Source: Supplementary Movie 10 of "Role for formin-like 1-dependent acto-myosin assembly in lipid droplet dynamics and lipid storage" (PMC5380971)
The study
The authors use human U2OS osteosarcoma cells to ask whether actin-related proteins found in the lipid droplet (LD) proteome, including formin-like 1 (FMNL1, an actin-assembly factor) and non-muscle myosin IIa, affect how LDs behave and store fat.

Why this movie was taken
It is one of several live recordings of tagged FMNL1 together with LDs. Cells were transfected with GFP-FMNL1 and given 200 µM oleic acid overnight to load LDs. No gene was silenced and no inhibitor is mentioned. Live Airyscan superresolution microscopy of a very small area; green = GFP-FMNL1, red = LDs stained with LipidTOX deep red. Two panels: greyscale on the left (probably the LD channel alone; the caption does not say) and the colour merge on the right. One image every 925 ms; the printed clock runs from 0 to 6.5 s, about 8 distinct images, each repeated in the file. Scale bar 0.5 µm. The caption mentions arrows and arrowheads as annotations.

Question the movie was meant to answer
Where is GFP-FMNL1 relative to neighbouring LDs, and how do its signal and the LDs' positions change over these few seconds?

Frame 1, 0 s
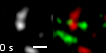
Lipid droplets store the cell's fat: a core of neutral lipid, chiefly triacylglycerol, wrapped in a phospholipid monolayer with its own proteins. Overnight oleic acid has pushed these U2OS cells to esterify fatty acid into that core, which LipidTOX stains. Droplets can move, touch, exchange lipid, fuse or separate. FMNL1, as a formin, is known to assemble unbranched actin filaments, on which non-muscle myosin IIa can pull. The movie asks whether FMNL1 gathers where droplets meet and whether their positions change with it; actin and myosin are not labelled, so any force must be inferred.

At the start, two droplets appear to be in close contact: a compact, lipid-bright one about 0.25 µm across at half its brightness, so not far above the resolution limit, and a dimmer, elongated neighbour, with continuous LipidTOX signal across a slight waist. At this resolution that could mean tight apposition, a lipid bridge or one misshapen droplet, and a still image cannot separate joining from parting. GFP-FMNL1 forms discrete patches rather than a coat around the droplets. One small patch overlaps the pair's flank near the waist, a stronger one abuts the compact droplet on the opposite side, and the largest lies off the droplets, probably in a separate FMNL1 pool.

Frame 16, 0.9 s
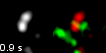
The pair now reads as two rounded droplets in contact, making one misshapen droplet less likely. The neighbour has gone from dim and elongated to bright and rounder in under a second. Surface tension keeps small droplets nearly spherical, so its earlier stretched shape was probably motion or defocus rather than a real lipid shape, and the brightening need not mean it gained fat. LipidTOX still runs across the waist and the centres remain about 0.35 µm apart, so neither fusion nor separation is evident.

GFP-FMNL1 now forms a faint band across the compact droplet just below the waist, linking the small flank patch to the stronger patch opposite. That stronger patch hardly moved, while the compact droplet shifted roughly 75 nm toward it, so the new overlap partly reflects droplet movement. FMNL1 may be gathering near the contact, perhaps on actin there, but it could also simply lie above or below. The larger FMNL1 pool rearranged too, so its changes are not confined to droplets.

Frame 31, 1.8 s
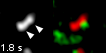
The two droplets stay together but swing around each other: their shared axis turns by about 30° in 0.9 s, in the same sense as a smaller turn in the previous interval. The neighbour does most of the moving, travelling roughly 0.16 µm toward the nearly stationary FMNL1 patch, while the compact droplet barely shifts. Their centres remain about 0.35 µm apart, so they are neither clearly merging nor separating. LipidTOX signal fills the waist more strongly, suggesting closer apposition or a lipid connection. A wide fluid neck should round up under surface tension: in a companion recording from this study, two larger touching droplets became one round droplet between images 2 s apart. The persistent dumbbell, unless held in shape, therefore favours tight contact or blur from motion, without excluding a narrow bridge.

GFP-FMNL1 now overlaps the neighbour's flank near the waist, largely because that droplet moved to it. The faint band across the compact droplet has gone, which weakens the idea of stable FMNL1 build-up there. Actin at the patch could be anchoring or pulling the neighbour, but diffusion or cytoplasmic flow could also turn the pair. The larger FMNL1 pool has spread and split, so it is dynamic away from this contact too.

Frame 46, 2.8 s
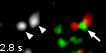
The two droplets have come apart: the LipidTOX signal that filled the waist has fallen to near background, and their centres have moved from about 0.33 to 0.47 µm apart. The neighbour did most of the moving, about 0.17 µm away, while the compact droplet barely shifted and now looks round, as surface tension would make a free droplet. Either a thin lipid bridge snapped (fission) or two tightly pressed droplets let go. One 0.9 s step cannot separate these, and the gap is close to the resolution limit. The neighbour's tapered far end may be motion blur or real stretching.

The FMNL1 patch now sits at the gap, touching both droplets, and has brightened by about a third or more while FMNL1 elsewhere did not rise. More FMNL1 has therefore probably gathered here as the droplets parted, although material coming into focus would look the same. The patch moved about 0.07 µm toward the compact droplet as the neighbour left, so it did not simply travel with the neighbour, which weakens the idea of a rigid anchor. FMNL1-built actin, perhaps pulled by myosin IIa, could be driving them apart, but the patch might only occupy the space. The larger pool also broke into new clumps.

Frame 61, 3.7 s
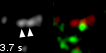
The compact droplet is again touching a droplet about 0.9 s after the pair appeared to part, so the gap was brief. LipidTOX signal again bridges the waist, and the centres are only about 0.3 µm apart. If the touching lobe is the old neighbour, it swung back by about 0.15 µm, the pair's axis has now turned about 80° in one sense since the start, and reversible touching is favoured over lasting fission. Rejoining through a thin lipid bridge, or overlap in depth, would look similar.

A dimmer second lobe lies on the far side, about as close to the neighbour's last position as the touching lobe is. It may be a stretched or motion-smeared part of one droplet, or a separate droplet; in that case the one now in contact could be a newcomer from another depth. All the lobes look dimmer, more likely from defocus or motion than from fat loss.

The FMNL1 patch has become rounder, shifted less than 0.05 µm and stays as bright as when the droplets were apart. It sits against the flank of the touching lobe, with a fainter extension over it, rather than on the waist, where FMNL1 is weak. Its persistence through parting and re-contact fits a local actin site, possibly one that tethers or draws droplets together, but FMNL1 presence alone cannot show force.

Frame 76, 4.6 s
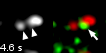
The contact is loosening, though the parting is incomplete. LipidTOX between the compact droplet and its neighbour has thinned to a faint haze, and the compact droplet has shifted by only about 0.1 µm. The neighbour's brightest point is about 0.6 µm away, but that is its far lobe, which has brightened strongly. A dim shoulder remains close to where the touching lobe lay at 3.7 s, so the facing droplet has probably moved much less than that distance suggests. A thin lipid link also remains possible.

The simplest reading is a dim nearer droplet beside a bright farther one, blurred together; fusion of the two would also give one bright body. The brightening probably reflects focus or overlap, since fat synthesis is far too slow.

The FMNL1 patch moved only about 0.06 µm and is at its brightest so far. It overlaps the shoulder and reaches into the narrow space beside the compact droplet, with a faint extension along the neighbour. FMNL1-built actin there could be pushing or pulling the droplets apart. However, nearby droplets and FMNL1 clumps also changed, so general cytoplasmic motion could contribute.

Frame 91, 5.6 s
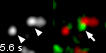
The compact droplet has now broken clear. Its centre is about 0.8 µm from the neighbour's nearer lobe, and the LipidTOX haze between them has given way to a dark gap well above the resolution limit. This rules against any lipid link thick enough to see, though it cannot tell fission of a thin bridge from release of touching droplets. The compact droplet, which had moved about 0.1 µm or less in each earlier interval, made most of this move, roughly 0.35 µm in 0.9 s. That could be an actomyosin or microtubule-motor pull, or cytoplasmic flow.

The neighbour again shows two lobes, about 0.3 µm apart. The nearer one lies almost where the dim shoulder was at 4.6 s, so two droplets overlapping in the image explain the earlier bright body better than a fusion would.

The main FMNL1 patch barely moved and stayed with the neighbour, now curving along the face the compact droplet left. Its signal fell by about a quarter, but FMNL1 elsewhere fell similarly, so a change of focus may account for it. Actin assembled there might have pushed them apart, but the widening gap holds little FMNL1. A smaller patch touches the compact droplet's trailing side, mostly because the droplet moved past it.

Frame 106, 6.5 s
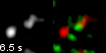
The compact droplet stays separate: a dark gap still divides it from the neighbour, so the parting at 5.6 s has lasted one more interval. It has slowed, drifting under 0.1 µm, so its earlier jump was a brief burst. Meanwhile the neighbour's nearer lobe moved about 0.15 µm toward it, trimming the centre distance to roughly 0.7 µm.

The neighbour is now a dim, slanted dumbbell with a thin tail. Surface tension opposes such a shape, so either force is drawing out lipid, or small droplets are overlapping, moving during the scan or leaving focus.

The main FMNL1 patch moved about 0.16 µm, roughly as far as that lobe and within about 35° of its direction. A physical link could carry them together, but the detached compact droplet drifted almost parallel to the lobe too, so shared flow is at least as likely. A faint FMNL1 arc now reaches toward the compact droplet, whose other flank meets a brighter patch. FMNL1 thus persists around droplets that touch and part, consistent with local actin acting on them, but the movie does not show that it drives separation.

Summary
Lipid droplets store triacylglycerol inside a phospholipid monolayer. They can touch, exchange lipid, fuse or separate, and motors or cytoskeletal filaments can move them. FMNL1 is known to assemble unbranched actin, which myosin IIa could pull on.

Two oleate-loaded droplets, in apparent contact at 0 to 1.8 s, swung around each other, their axis turning about 80° in one sense by 3.7 s. They parted to about 0.47 µm at 2.8 s, were back in contact at 3.7 s and joined only by a faint haze at 4.6 s. A dark gap separated them at 5.6 s and persisted at 6.5 s, when their centres were about 0.7 µm apart. This assumes the same compact droplet was followed through its 0.35 µm jump, and that the lobe touching it from 3.7 s was the original neighbour. The neighbour's two lobes were probably two droplets overlapping in the image.

One FMNL1 patch beside the pair moved little until 5.6 s. It brightened by about a third between 1.8 and 2.8 s, stayed bright at 3.7 s, peaked at 4.6 s, then fell back. FMNL1 elsewhere did not rise with the first parting. Surface tension favours round droplets, so touching droplets explain the dumbbells more simply than a wide fluid neck.

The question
Partly answered. GFP-FMNL1 forms discrete patches beside droplets rather than a full coat. The main patch lies next to the compact droplet at 0 s, overlaps the neighbour's flank at 1.8 s, sits at the gap at 2.8 s, against the touching lobe at 3.7 s, and over the neighbour's near shoulder at 4.6 s. It then stays with the neighbour as the compact droplet leaves (5.6 to 6.5 s). FMNL1 thus rises locally as the droplets first part, but stays high when contact returns, so the rise does not mark parting alone. Focus and clipped signal limit its size. The FMNL1 share near droplets is about twice the chance level, but this small field cannot exclude coincidence. Whether FMNL1 causes contact or parting is not answered: actin and myosin are unlabelled, this is one pair without a control, and overlap in one plane does not prove binding. In a companion recording, droplets in a cell given the actin inhibitor cytochalasin D were more clustered and less mobile than in the control, so actin plausibly helps disperse them.

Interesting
1. The pair touched and parted without lasting fusion. In other cells, unprovoked droplet fusion is also rare (PMC3009727). The monolayer and its proteins may resist coalescence, though a thin bridge could have broken. Moderately confident. Faster volumetric imaging, with photobleaching of a fluorescent lipid in one droplet, would test for lipid exchange.

2. The neighbour has a thin LipidTOX-positive tail at 6.5 s. Force could be drawing out lipid, or a small droplet may have moved during the scan. Low confidence, since it is clear in only one frame. Faster imaging with a monolayer marker such as perilipin, plus an ER marker, would help.

3. The FMNL1 patch beside the pair persisted and brightened, while clumps farther away reshaped more between 0.9 and 5.6 s; in the first and last intervals the two changed alike. Droplet contact might recruit or stabilise FMNL1, perhaps on actin, much as GFP-FMNL1 is recruited to mitochondria engaged by actin waves (PMC11076292). Moderate to low confidence, because focus also affects both. Photobleaching recovery at and away from droplets, with an actin probe and FMNL1 depletion, would test it; the formin inhibitor SMIFH2 would be ambiguous because it also inhibits myosins (PMC8121067).

